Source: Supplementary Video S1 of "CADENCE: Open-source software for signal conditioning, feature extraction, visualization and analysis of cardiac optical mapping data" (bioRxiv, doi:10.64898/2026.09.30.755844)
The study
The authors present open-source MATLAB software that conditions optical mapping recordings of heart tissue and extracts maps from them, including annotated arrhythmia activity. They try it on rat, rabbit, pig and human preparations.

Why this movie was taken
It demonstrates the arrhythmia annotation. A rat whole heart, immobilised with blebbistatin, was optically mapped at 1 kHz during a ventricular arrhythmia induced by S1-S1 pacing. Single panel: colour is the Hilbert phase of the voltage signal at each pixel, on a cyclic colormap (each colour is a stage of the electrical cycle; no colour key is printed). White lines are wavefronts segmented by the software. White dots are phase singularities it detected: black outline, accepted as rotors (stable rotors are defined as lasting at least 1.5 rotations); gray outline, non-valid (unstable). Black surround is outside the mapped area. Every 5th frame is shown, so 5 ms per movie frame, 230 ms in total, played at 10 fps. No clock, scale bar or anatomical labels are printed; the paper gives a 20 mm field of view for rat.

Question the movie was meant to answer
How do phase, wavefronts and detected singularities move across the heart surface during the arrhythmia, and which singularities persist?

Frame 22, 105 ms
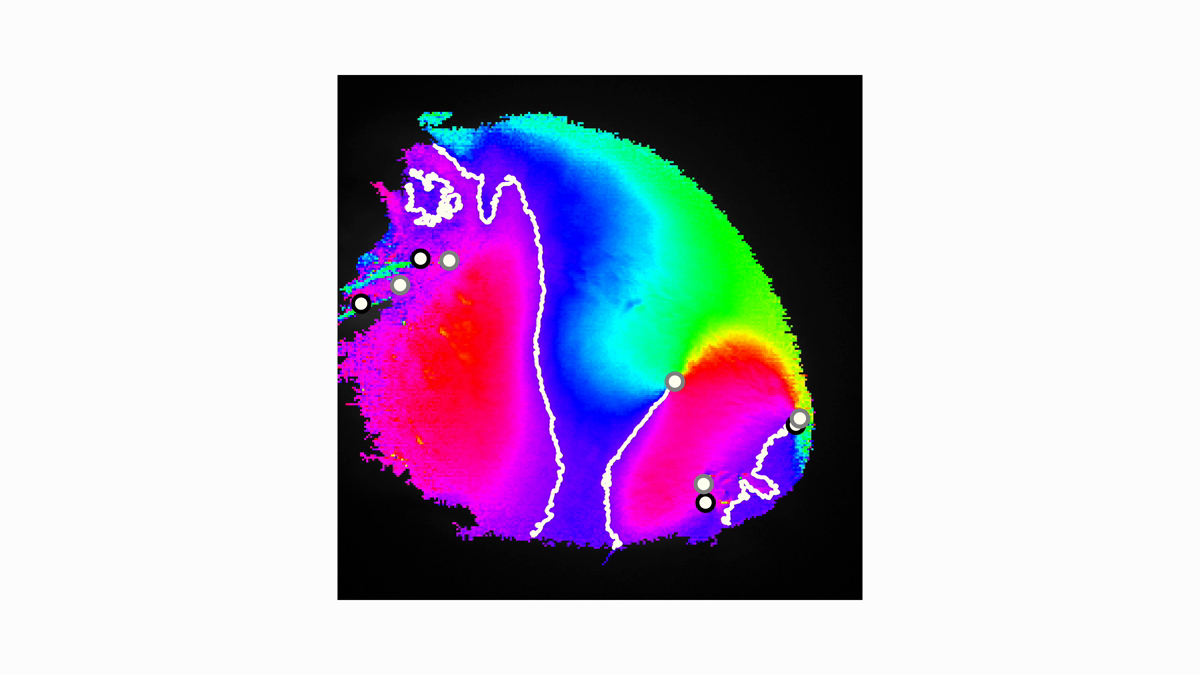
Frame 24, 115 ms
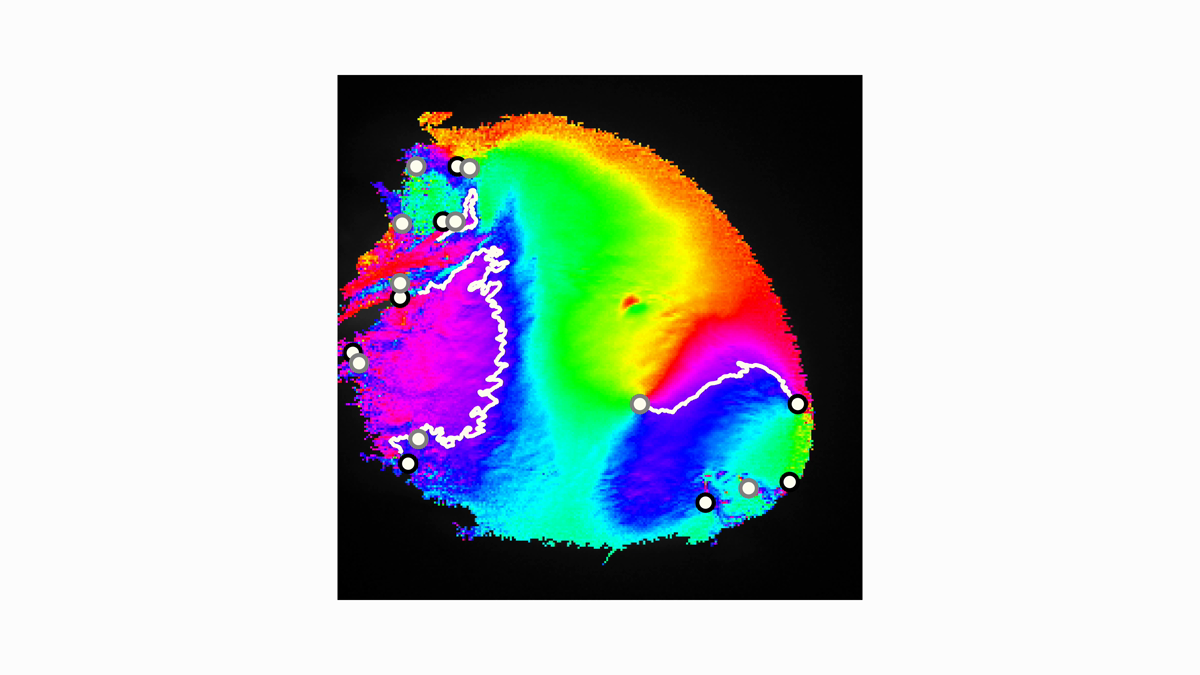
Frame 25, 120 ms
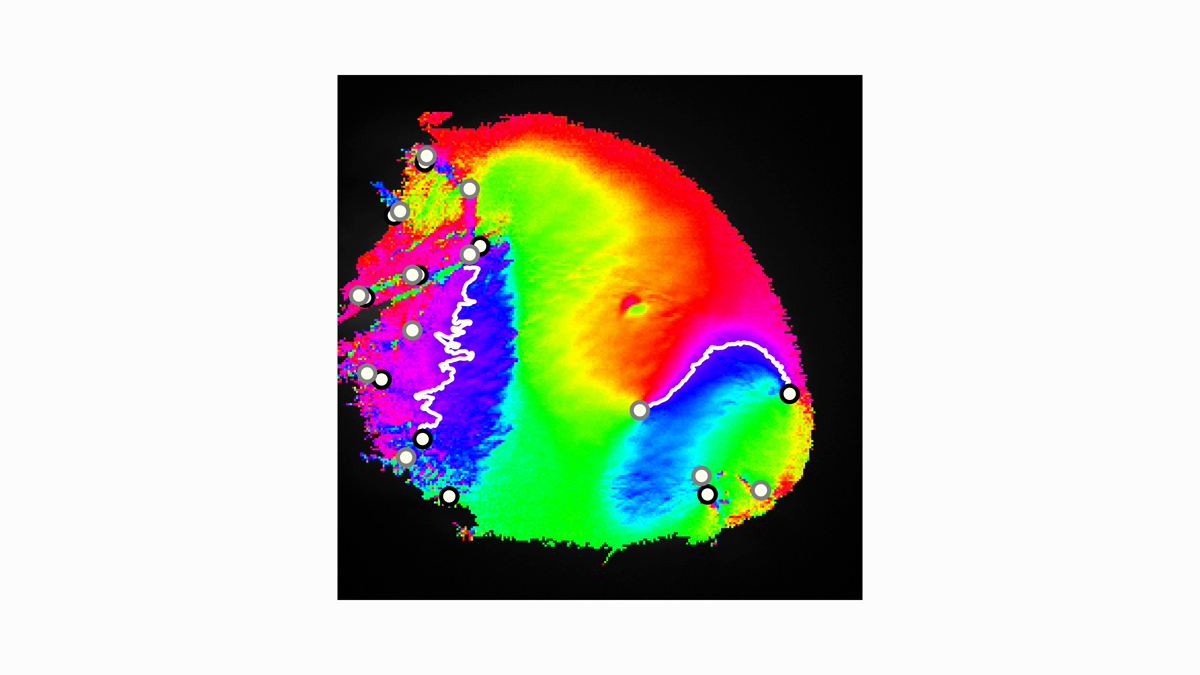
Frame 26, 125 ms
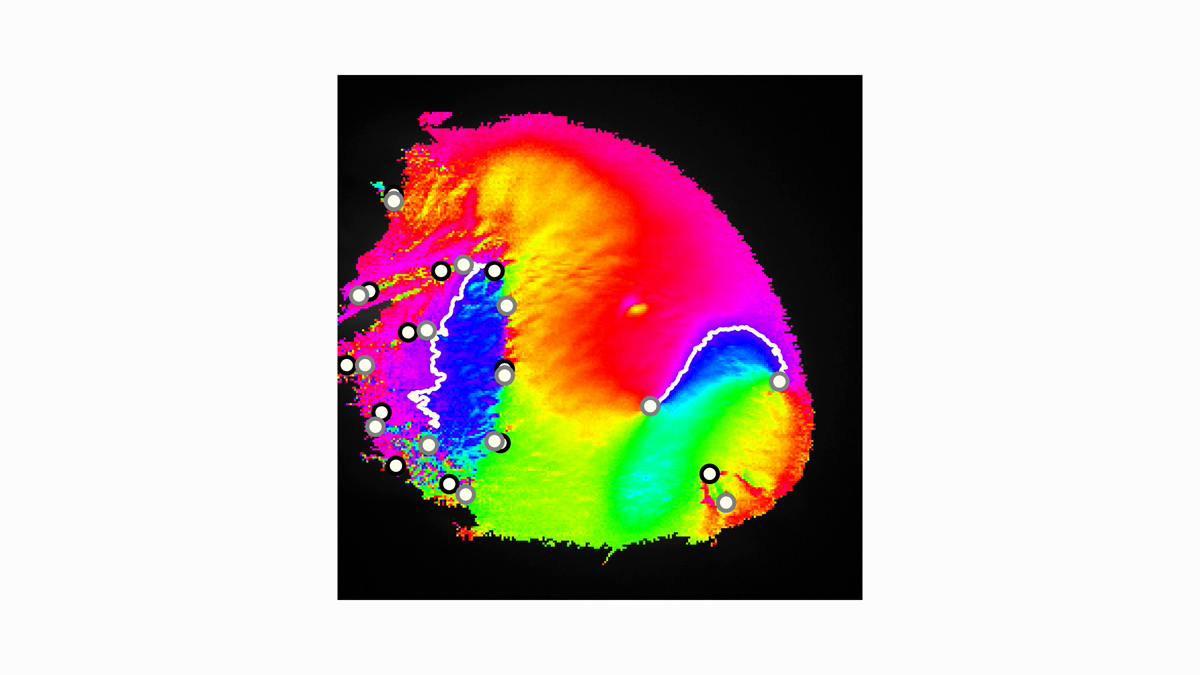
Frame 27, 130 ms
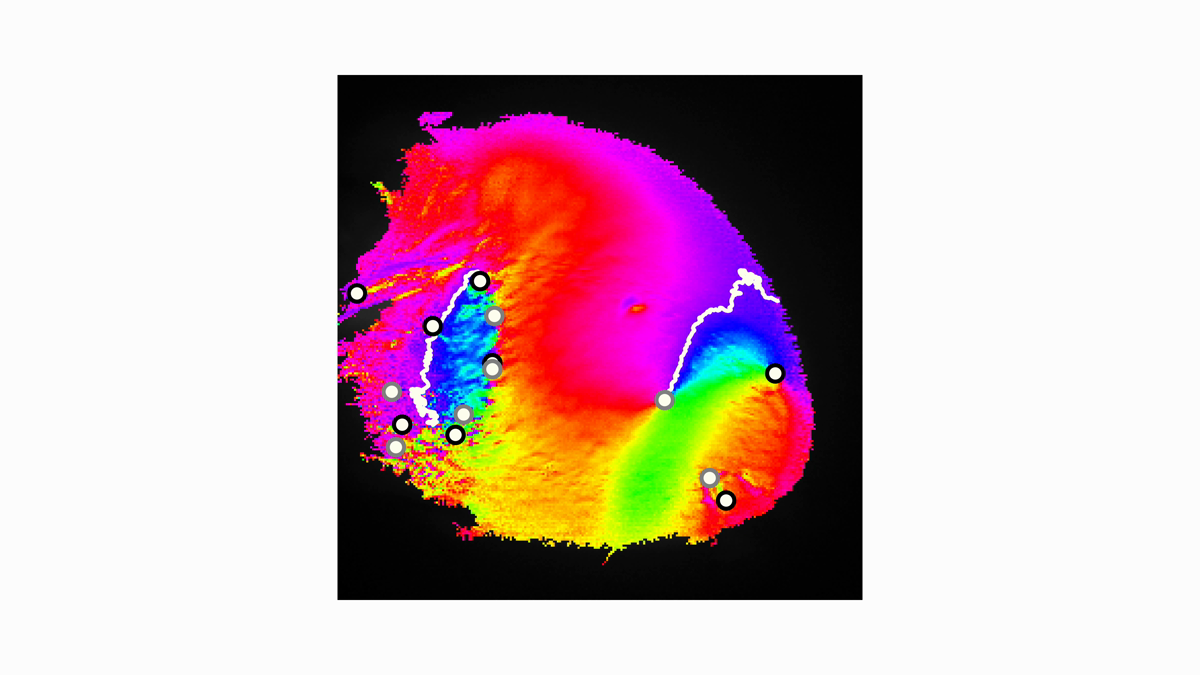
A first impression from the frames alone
The wave entering from the lobe's outer edge gains ground each turn, and the collision point moves toward the ragged side. Seen: two arms meet near the lower margin once per turn. They meet inside the lobe at about 110 ms, between lobe and mid-surface at 160 ms, and near the inner pivot's own line at 205-210 ms. The shift is roughly 4 mm by eye, if the panel is the 20 mm field. The wait from outer-edge entry to collision grows from under 10 ms (entry about 105 ms) to about 15 ms (145 ms) and about 20-25 ms (185 ms). The outer entry itself keeps recurring about every 40 ms. Known: when two periodic sources compete, the collision line moves away from the faster or earlier one. Inference: control may be passing from the visible counterclockwise pivot to an outer source, either a clockwise core at or beyond the edge or a path around the unseen side. From 165 ms, the wave that next sweeps up the outer margin comes largely from this outer arm. The inner pivot may then be partly a follower, which the summary does not consider. If S1-S1 stimulation was still running, a stimulus near the lobe could also give a regular entry.

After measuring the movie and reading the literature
Wave meeting line and rotor centre shift together
During three turns of one fast rat-heart arrhythmia, the line where two electrical waves meet moved about 3 mm across the lower surface while the visible rotor centre moved the same way, with no sign that the advancing wave was speeding up; why the centre moved is untested.

What could not be tested comes first: there is one movie of one surface, with no raw data or stimulus channel, so nothing here shows what drives the arrhythmia.

The movie shows two wave arms meeting near the lower margin once per turn. One enters at the apical edge; the other descends beside an inner pivot. The first reader saw the meeting place move left and suspected an outer source taking control.

The shift is real in the three collisions counted. After turning colour back into phase, 43 of 44 row-threshold readings place the meeting point further left at both steps, by 2.5-3.5 mm in all. These readings overlap and represent three events. An earlier, unrestricted search failed on some rows. Synthetic recordings with the same filter and frame interval returned collision positions within about 0.2 mm. The wait from edge entry to collision grows from about 14 to 20 to 29 ms. An earlier turn, at 27-75 ms, does not fit: the lobe front then already crossed those rows.

A faster or earlier outer source was not found. The lobe follows the LV base by 2.6-4.1 ms in all six activations, and a control shows that an advance of 4 ms per turn would have been detected. The outer arm reaches the lower mid-surface later each turn. In the last turn, tissue just left of the meeting line is on time above the pivot and about 16-20 ms later than before below it. The pivot moves left in both steps. An edge core of opposite charge is present from frame 3, in 34 of 47 frames, so it is not a newcomer. Supplementary Fig. S1e shows the pivot already near its left site at about 2000 ms, apparently more than a second before this clip.

Several measurements cut the other way. The lower left averages 44 ms per turn against 39.4 at the lobe. One of four edge sites runs 1-2 ms earlier. In the first step, timing changes do not explain the shift. The collision follows the pivot only loosely.

I therefore favour, at about 50%, a coupled pair at about one rate with a wandering inner pivot; entrainment by the outer waves (22%) remains open, as does a hidden wave (13%). The paper shows one rotation and says collision and displacement metrics are unavailable. Displacement of spirals by faster trains is known from models and singularities on block lines from rabbit hearts. What is left is a single measured example, with a caution about one rotor drifting several millimetres.

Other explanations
A. Outer waves entrain the lower surface and push the pivot (stronger form of the reader's idea), 22%. For: lower-left 44 against 39.4 ms; small advance at one edge site; faster trains displace spirals in a model (PMC7691998). Against: lobe and base share a rate; the outer arm slows; Fig. 5a dominant frequency is about 25 Hz almost throughout, though 2 s windows cannot resolve a few beats; leftward pivot near 2000 ms. Decisive test not possible here.

B. Hidden septal, RV or back-surface wave, 13%. For: a large left region activates within a few ms in the last turn. Against: that region has low regularity. Not testable on one view.

C. Ongoing pacing near the apex, 3%. For: pacing induced the rhythm; unidentified dark objects near the apex. Against: the file name in Fig. S1e contains '45ms'; if that is the pacing interval (inference), it does not match 38-41 ms; earliest lobe activation is at the edge, not at those objects.

D. Processing artefact, 7%. For: singularities can sit on block lines (PMC8494009); 50 Hz low-pass on a 25 Hz rhythm. Against: 43 of 44 readings agree; synthetic controls pass; voltage maps in Fig. 5b show both arms.

E. Other, 5%.

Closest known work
Nearest opened: PMC7691998 (passages), a human-ventricle model in which pacing faster than a spiral progressively shifts it to the boundary. Same: pivot displaced away from incoming waves. Differs: model, imposed faster source; here no faster source was found.
PMC8494009 (passages): rabbit VT optical mapping; nearly all detected singularities lie on phase-defect lines. Same: pivot moving along a steep phase line. Differs: rabbit; no collision tracked over turns in the passages read.
PMC12665521 (passages): simulated AF; reentries come in opposite-handed pairs, some incomplete. Same: opposite-charge inner and edge cores. Differs: atria, simulation.
Openings only, not opened: PMC12672457, PMC13705599, PMC4637448.
Left as new: only the measured joint shift of collision and pivot in this one rat recording. Nine title/abstract searches found no such measurement, a limited test.

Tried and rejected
Outer source speeding up: not found; lobe-base lag rises by about 1.5 ms over six activations, and the control would have seen 4 ms per turn. Outer core new near 165 ms: rejected, edge charge from frame 3. Monotonic gain over the whole movie: rejected by the turn at 27-75 ms. Repeated frames: none, frame-to-frame change 29-43 grey levels. Regional rate maps: not used, because a moving singularity changes the count on either side. Cycle lengthening from 38 to 41 ms: within about 2 ms per-interval error, not claimed. Tight tracking of pivot by collision: not found. Unrestricted collision picking at y=350-390: unreliable, replaced by a check.

